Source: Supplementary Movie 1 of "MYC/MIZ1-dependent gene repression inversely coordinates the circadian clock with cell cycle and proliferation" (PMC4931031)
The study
The authors use cultured human U2OS cells carrying a doxycycline-inducible, V5-tagged MYC to test whether and how MYC levels affect the circadian clock and cell proliferation.

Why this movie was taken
It follows a clock reporter in living cells with and without induced wild-type MYC. The cells (U2OS t-rex Rev-VNP tetO-MYC:V5 WT) express Rev-VNP, a destabilised nuclear Venus fluorescent protein driven by the mouse Rev-erbα promoter; it is shown in green, and brightness reports recent reporter expression. Cells were synchronised with dexamethasone, washed, then given PBS (left panel, Ctrl) or doxycycline to induce MYC (right panel, MYCox). Images were taken hourly on an IncuCyte ZOOM; the printed clock runs from day 0, 0:00 to day 4, 5:00. Scale bar 300 µm; the printed field size is 1.58 x 1.19 mm. The clock and scale bar are rotated by 90 degrees. Text labels are overlaid on some frames.

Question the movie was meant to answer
How does Rev-VNP fluorescence change over time, in the population and in single cells, with and without induced MYC?

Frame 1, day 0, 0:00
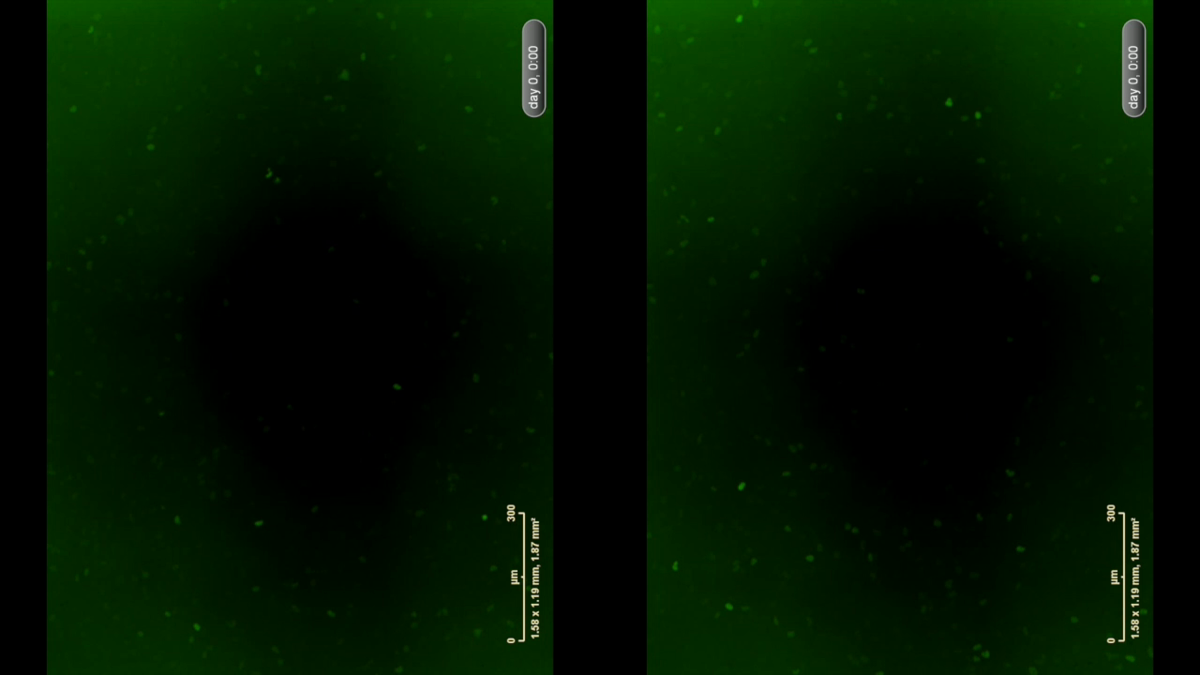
These human U2OS osteosarcoma cells each carry their own circadian clock, and Rev-VNP reads out one arm of it. In work on mammalian clocks, BMAL1:CLOCK binds E-boxes in the Rev-erbα promoter and drives transcription; PER and CRY proteins accumulate and shut BMAL1:CLOCK off, then decay, closing a loop of about 24 hours. REV-ERBα itself represses BMAL1, forming a second loop. Because the nuclear Venus is destabilised, its level should fall soon after the promoter quietens, so each nucleus can report rises and troughs. Dexamethasone, acting through the glucocorticoid receptor, resets the cells to a common phase so the population should cycle together. MYC also binds E-boxes, so induced MYC could drive the reporter directly, disturb the clock's feedback, or both.

At the start, both populations express Rev-VNP weakly: most visible nuclei are faint, with a few brighter ones scattered among them, so promoter output already varies between cells. The control and MYCox cells look broadly alike, as expected if doxycycline has not yet had time to raise MYC, although this frame cannot show MYC itself. The uneven background hides dim nuclei in the centre, so their scarcity there does not mean cells are missing. One time point cannot show rhythm or phase.

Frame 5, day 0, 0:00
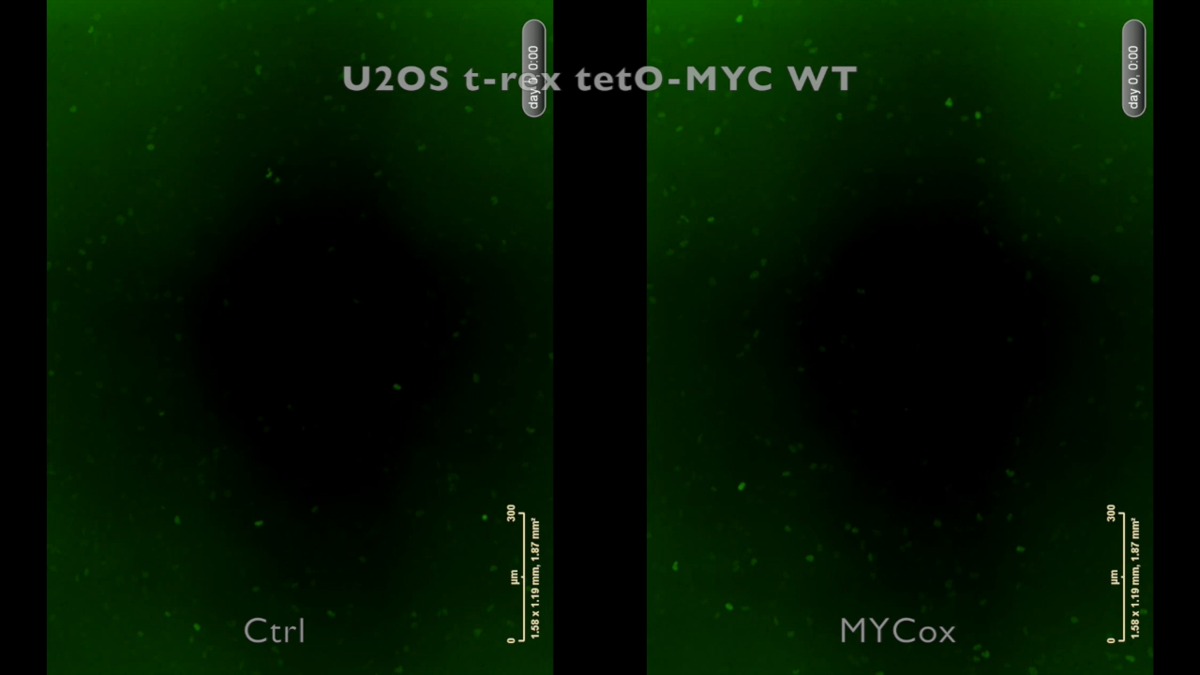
The cells have not changed, because no biological time has passed: the clock still reads day 0, 0:00, and in both populations the same nuclei sit in the same places with the same Rev-VNP brightness while only the labels appear. This is one held time point, so the steadiness says nothing about whether the reporter is stable or the clock is stopped.

It does fix the baseline for each population. Control and MYCox cells both start with mostly dim nuclei and a few brighter ones, and the MYCox field seems to have slightly more visible nuclei. That small difference probably reflects cell density, background or chance rather than MYC, since induced MYC has to be transcribed and translated before it can act on the Rev-erbα promoter. Later differences should therefore be judged by how each population changes from its own start.

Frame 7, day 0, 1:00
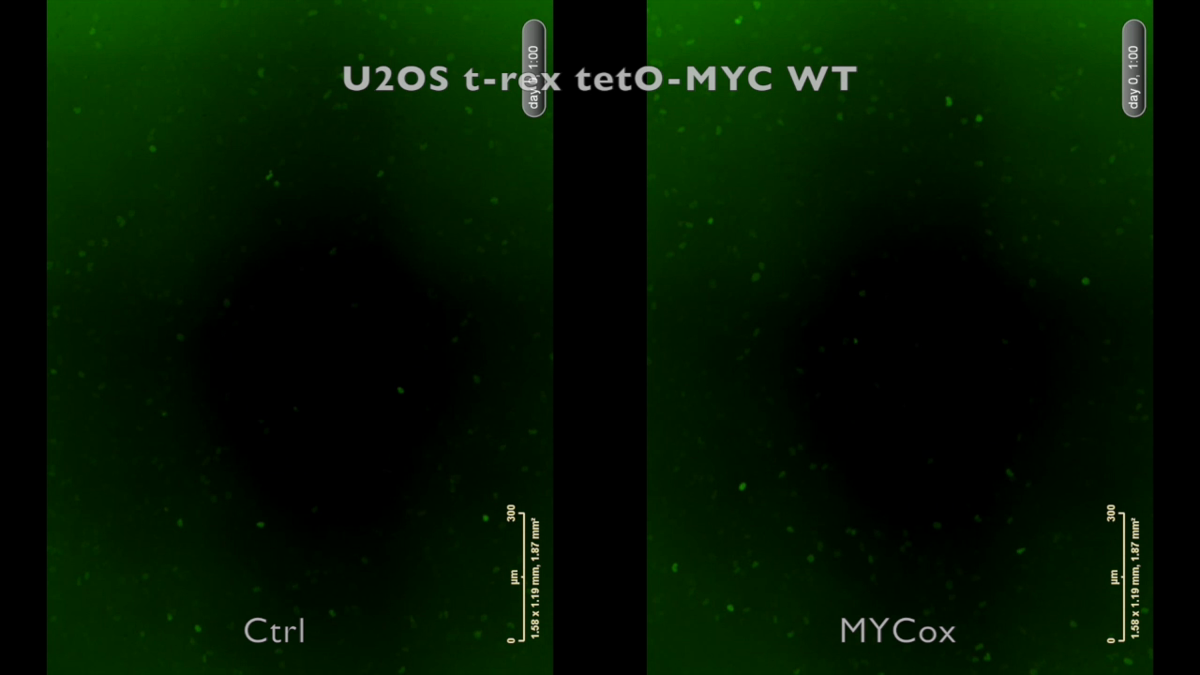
Rev-VNP output barely changes in either population over this first hour. Most of the brighter nuclei can be matched between the two time points and keep roughly the same rank, so cells that began with higher reporter levels still have them. A few nuclei in the MYCox field look slightly brighter, but the background has also shifted, so this is not yet evidence of a promoter response.

This is expected on the timescale involved: an hour is about one twenty-fourth of a circadian cycle, and new Venus must be transcribed, translated and folded into a fluorescent form before a promoter change shows. Doxycycline-induced MYC must itself be made first, so any effect on the reporter would probably lag further.

The cells are alive and motile. One bright MYCox nucleus moves roughly 20-25 µm relative to its neighbours, a plausible crawl for U2OS cells, so later single-cell traces will need tracking rather than fixed positions.

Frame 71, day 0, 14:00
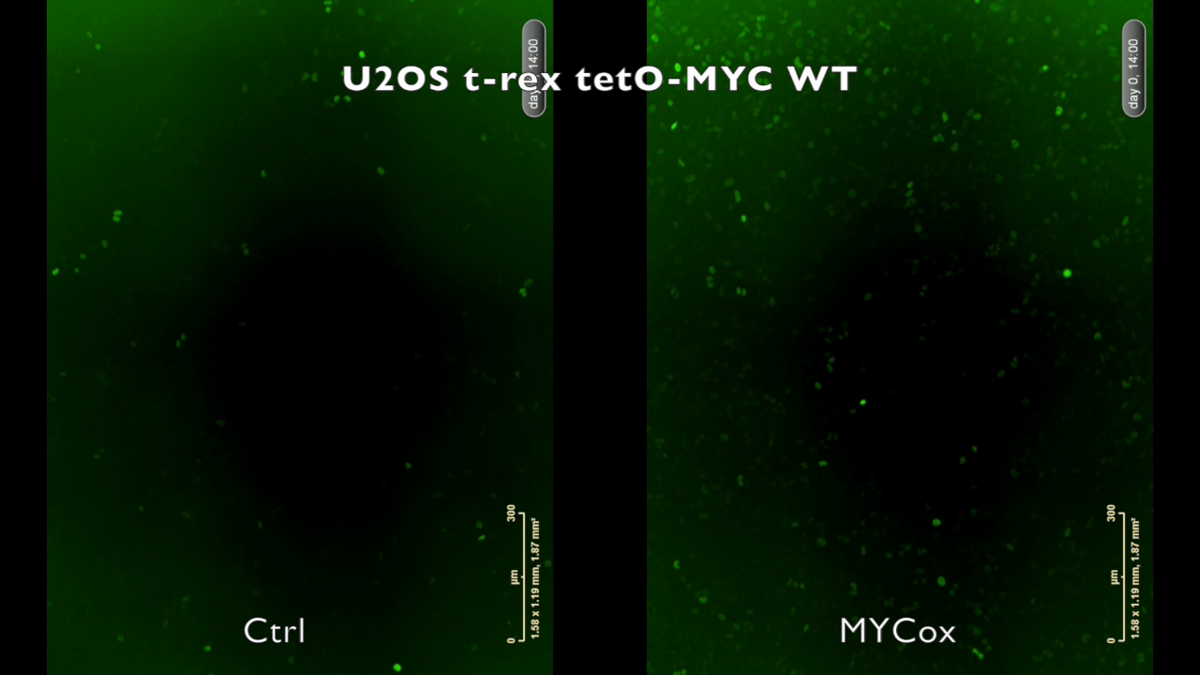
Both populations first raise Rev-VNP, then let it fall, but MYCox cells rise much further. Control cells roughly double their visible nuclei by about 6 h, then dim to fewer than they began with by 14 h. That brief rise probably follows the dexamethasone reset, and the fall is expected if PER/CRY repression is carrying the synchronised clocks toward a trough while destabilised Venus is cleared. A few stay bright, so cells differ in phase or expression.

MYCox cells climb from 1-2 h, clearly by 5-7 h, and crest near 9 h at about three times the control count, even in the dark centre, then ease down by about a quarter to 14 h. This is too many nuclei, too quickly, for division to explain, so existing cells are probably raising promoter output. Newly made MYC may act with its partner MAX on the Rev-erbα E-boxes. In the study's companion movie, doxycycline-induced V393D MYC amplifies this early rise little, so doxycycline alone is an unlikely cause; but such MIZ1-binding mutants should still activate E-boxes [PMC5376643], so indirect effects remain possible. Without a complete cycle, neither rhythm nor its loss is shown yet.

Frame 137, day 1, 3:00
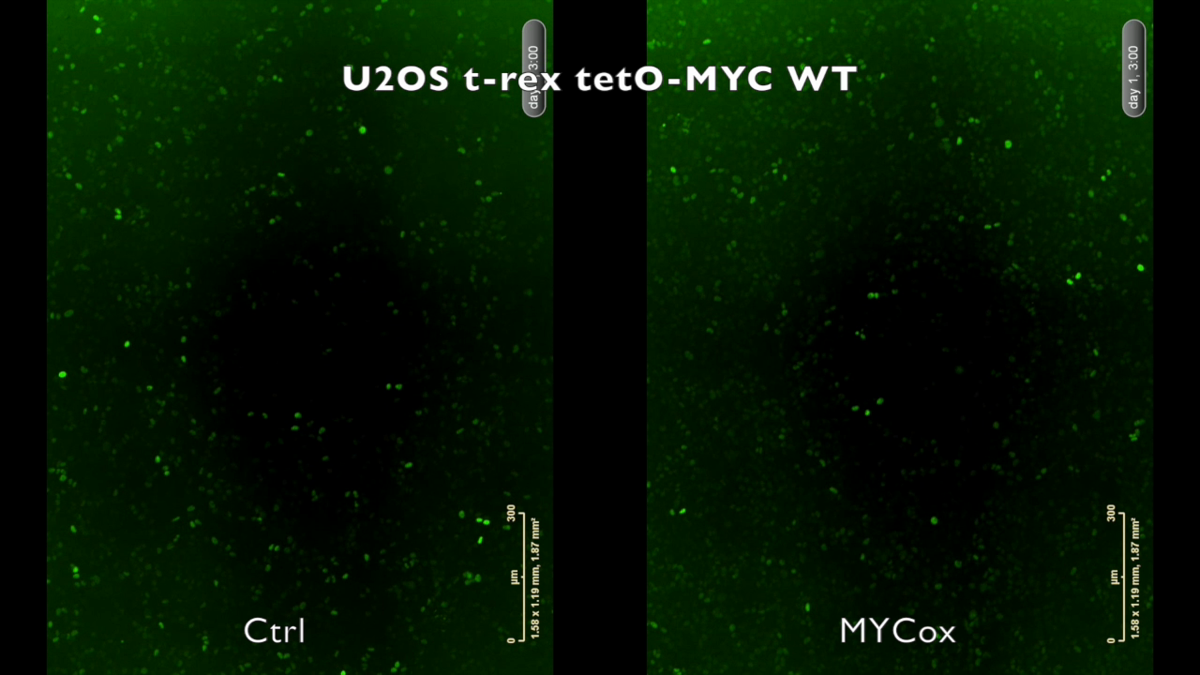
Control cells begin their first large shared rise in Rev-VNP: output is lowest around 16-18 h, faint nuclei reappear by 20-22 h, and the population brightens steeply to 25-27 h, well above its small early crest, even in the dark centre. So many nuclei reappearing within hours means existing cells are re-expressing the reporter together; division may add a few, since some bright nuclei sit in close pairs. Underneath, PER and CRY have probably decayed enough to free BMAL1:CLOCK at the Rev-erbα E-boxes. This fall and return supports the synchronised clock proposed earlier, though one trough cannot give a period.

MYCox cells move in the same direction with less depth. They dim until about 18-19 h to roughly 60% of their 9 h level, keeping many nuclei visible, then brighten alongside the control cells, so visible nuclei about double by 27 h and total reporter matches the control. The shared timing suggests the clock still shapes their promoter at this stage, while MYC probably raises the floor and so fills in the trough. Both populations now show many positive nuclei, so a single time point would miss the difference, which lies in their history.

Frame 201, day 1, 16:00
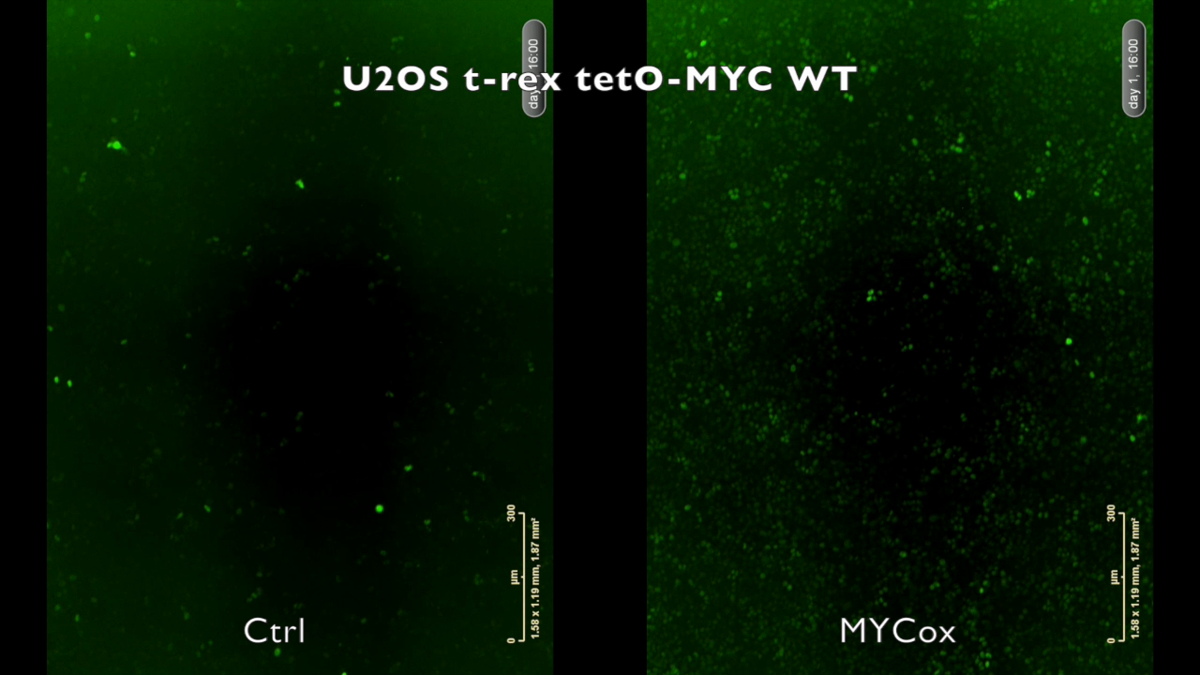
Control cells enter a second shared trough while MYCox cells keep climbing, so the two populations now move in opposite directions. Control Rev-VNP holds to about 29 h, weakens by 31-33 h and is lost from most nuclei by 35-37 h; only scattered bright cells remain at 40 h. The second fall comes roughly a day after the first, which strengthens the case for a circadian rhythm, with PER/CRY probably repressing BMAL1:CLOCK again. The wide loss over a few hours also fits rapid clearance of destabilised Venus, since dilution by division would be slower.

MYCox cells do not turn down at the control crest. Their rise only slows around 29-32 h, then many dim nuclei brighten from about 33 h, even in the dark centre, so visible nuclei grow by about two thirds between 27 and 40 h. Sustained MYC probably keeps the promoter active when the clock would normally silence it. Division may add nuclei too, but individual nuclei also gain signal, so it cannot be the whole cause. A strong reporter does not show whether the underlying oscillator has stopped, is masked or has shifted phase.

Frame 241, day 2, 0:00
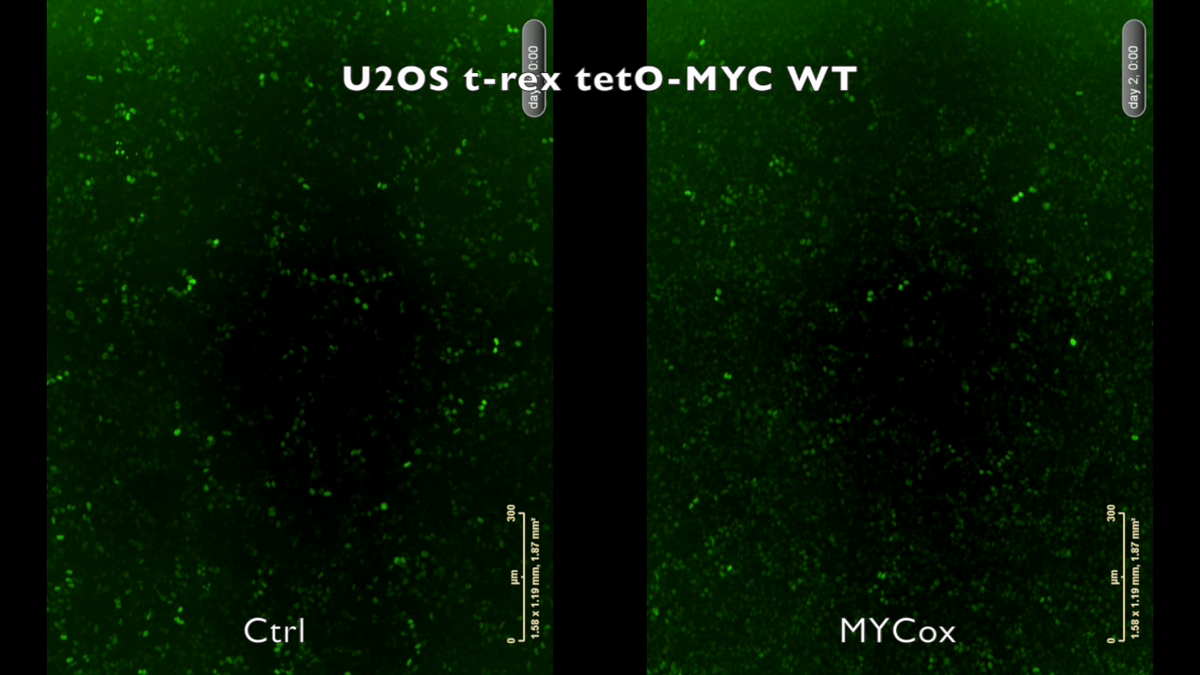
Control cells climb out of their second trough and switch Rev-VNP back on together. Most stay dark until about 41-42 h, faint nuclei return by 44 h, and the rise is steep between 45 and 48 h. This rise and the previous one pass through their midpoints about 24 h apart. The repeat is the strongest evidence yet for a circadian cycle, with BMAL1:CLOCK probably released again as PER/CRY decay. The cells are not identical: one round, bright cell that stayed lit through the trough fades as its neighbours brighten, so it may be out of phase or unhealthy.

MYCox cells finish their long climb, reaching a broad plateau at about 42-44 h and holding close to it to 48 h rather than joining the new rise. By 48 h more control nuclei than MYCox nuclei are strongly lit, so MYC has not simply added a fixed amount to a normal rhythm. That favours a weakened or phase-shifted clock, perhaps because MYC lowers BMAL1 through REV-ERBα or through MIZ1, both proposed in other work [PMC8305799], but dilution or reporter saturation could also flatten the output.

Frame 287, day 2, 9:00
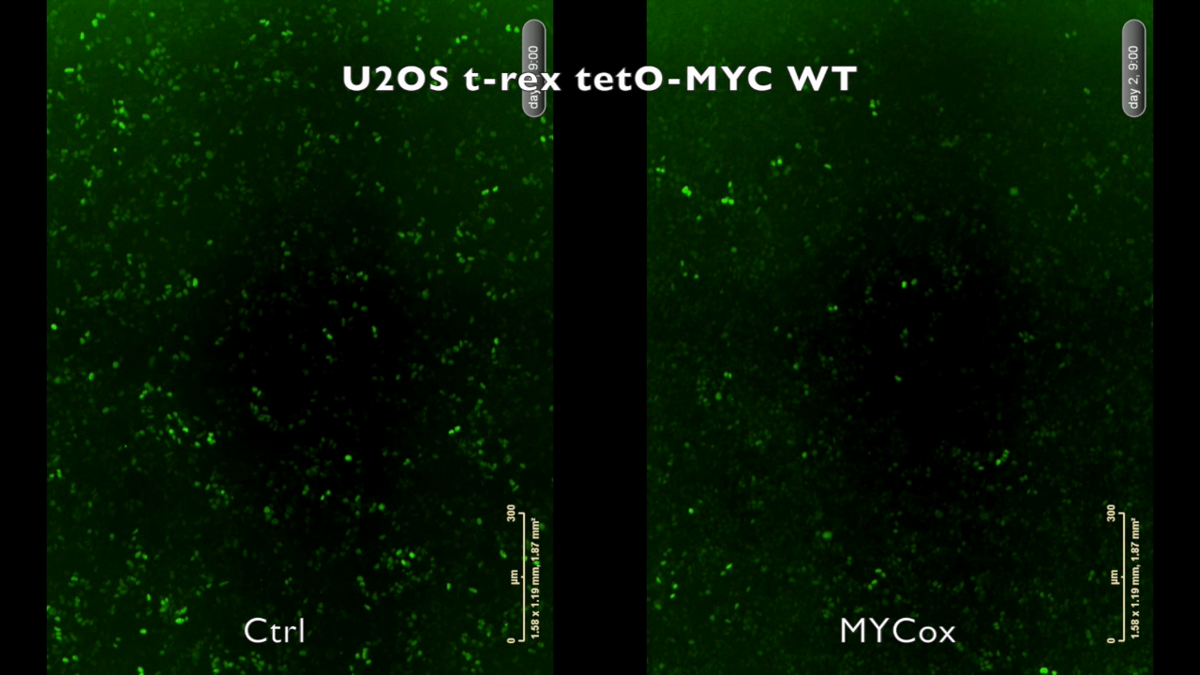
Control cells complete their second large rise and begin to come down, while MYCox cells let Rev-VNP fade. Control nuclei keep brightening to about 53-54 h, even in the dark centre, then the fainter ones dim by 57 h. The previous crest was at about 27-28 h, so the peaks lie roughly 26 h apart, supporting a circadian cycle. PER/CRY are probably closing the loop again. Many control nuclei remain bright, so cells are not leaving the peak in perfect step.

MYCox cells leave their plateau from about 49-51 h: roughly half of the nuclei that can be followed lose a fifth or more of their signal by 57 h, and visible nuclei drop by about 40%, though several hundred remain. Induced MYC therefore does not simply hold the promoter on. BMAL1 may have been lowered, through REV-ERBα or MYC-MIZ1, enough to starve the promoter, or induced MYC may be declining; a slow or phase-shifted oscillation also remains possible. General cell damage is less likely, though not excluded, since some nuclei still express strongly.

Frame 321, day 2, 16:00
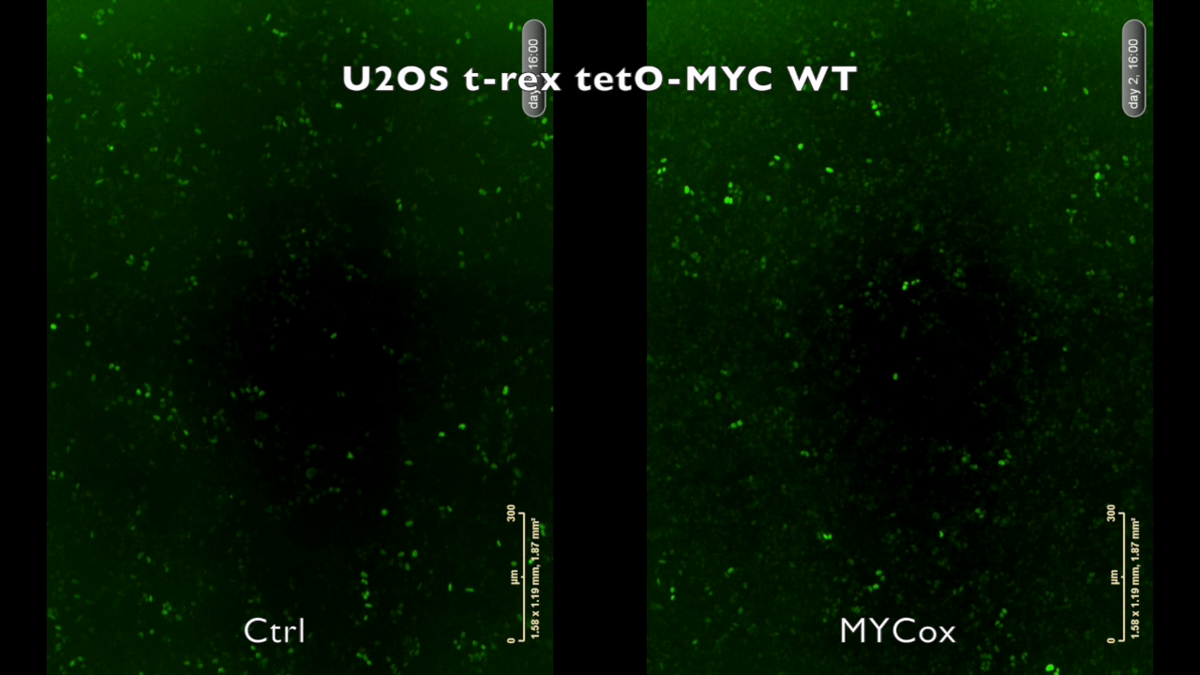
Control cells run down toward a third trough, while MYCox cells keep fading to about 60 h and then make a modest recovery. Control nuclei fade progressively from their 53-54 h crest, and by 64 h many have dropped out of view, including most in the dark centre. This fall passes its midpoint about 26 h after the previous one, as expected if PER/CRY again restrain BMAL1:CLOCK. Some nuclei, including a short chain of neighbours, stay lit through the decline, so these cells probably lag in phase or express more reporter.

MYCox output reaches a low at about 60 h, then many faint nuclei return by 62-64 h. Slight blur around 59-60 h exaggerates the dip, but the gain continues for several hours. It weakens the idea that induced MYC is simply running out or the promoter is permanently starved of BMAL1. A weak, altered rhythm could give this gain as control cells fall, but the long MYCox climb from 19 to 43 h spanned both a control rise and a control fall, so the pattern is not a simple antiphase. Slow drift in MYC or cell state could also produce it.

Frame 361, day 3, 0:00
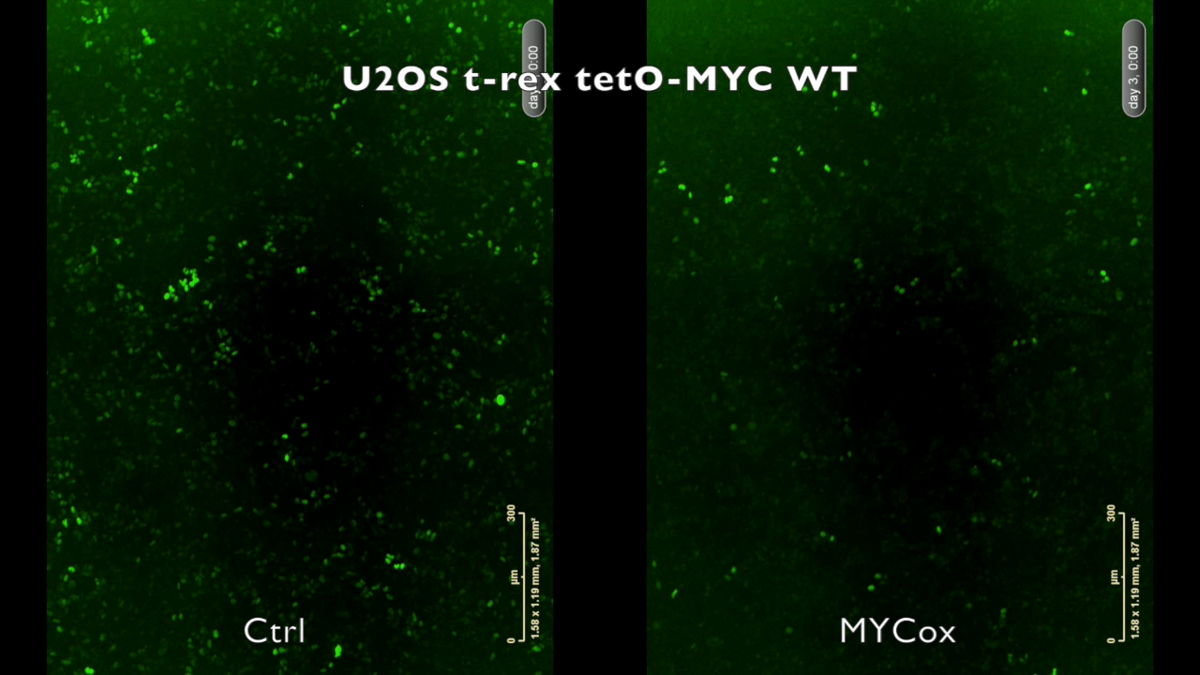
Control cells pass through their third trough and switch Rev-VNP on again together. Output is lowest around 65-66 h, faint nuclei return by 68 h, and the rise is steep from 70 to 72 h, even in the dark centre. Earlier rises began at about 20-22 and 42-44 h, so this return, roughly a day later, makes a sustained circadian rhythm the best reading, probably with BMAL1:CLOCK freed again as PER/CRY decay. One tight cluster, dim at 64 h, lights up early, a couple of hours ahead of the population, and becomes brightest, perhaps a clone sharing phase and strong reporter expression. The chain that stayed lit through the decline fades as its neighbours rise, favouring phase lag over simply higher expression.

MYCox cells reverse their brief recovery: many faint nuclei persist to about 65-66 h, then dim by 69-72 h, leaving fewer faint nuclei among scattered bright cells. This peak of about 64-65 h falls in a control trough, which would fit a weak, displaced rhythm, but the longer MYCox climb began together with a control rise, so the evidence is mixed and falling MYC or changing cell state could also contribute to this decline.

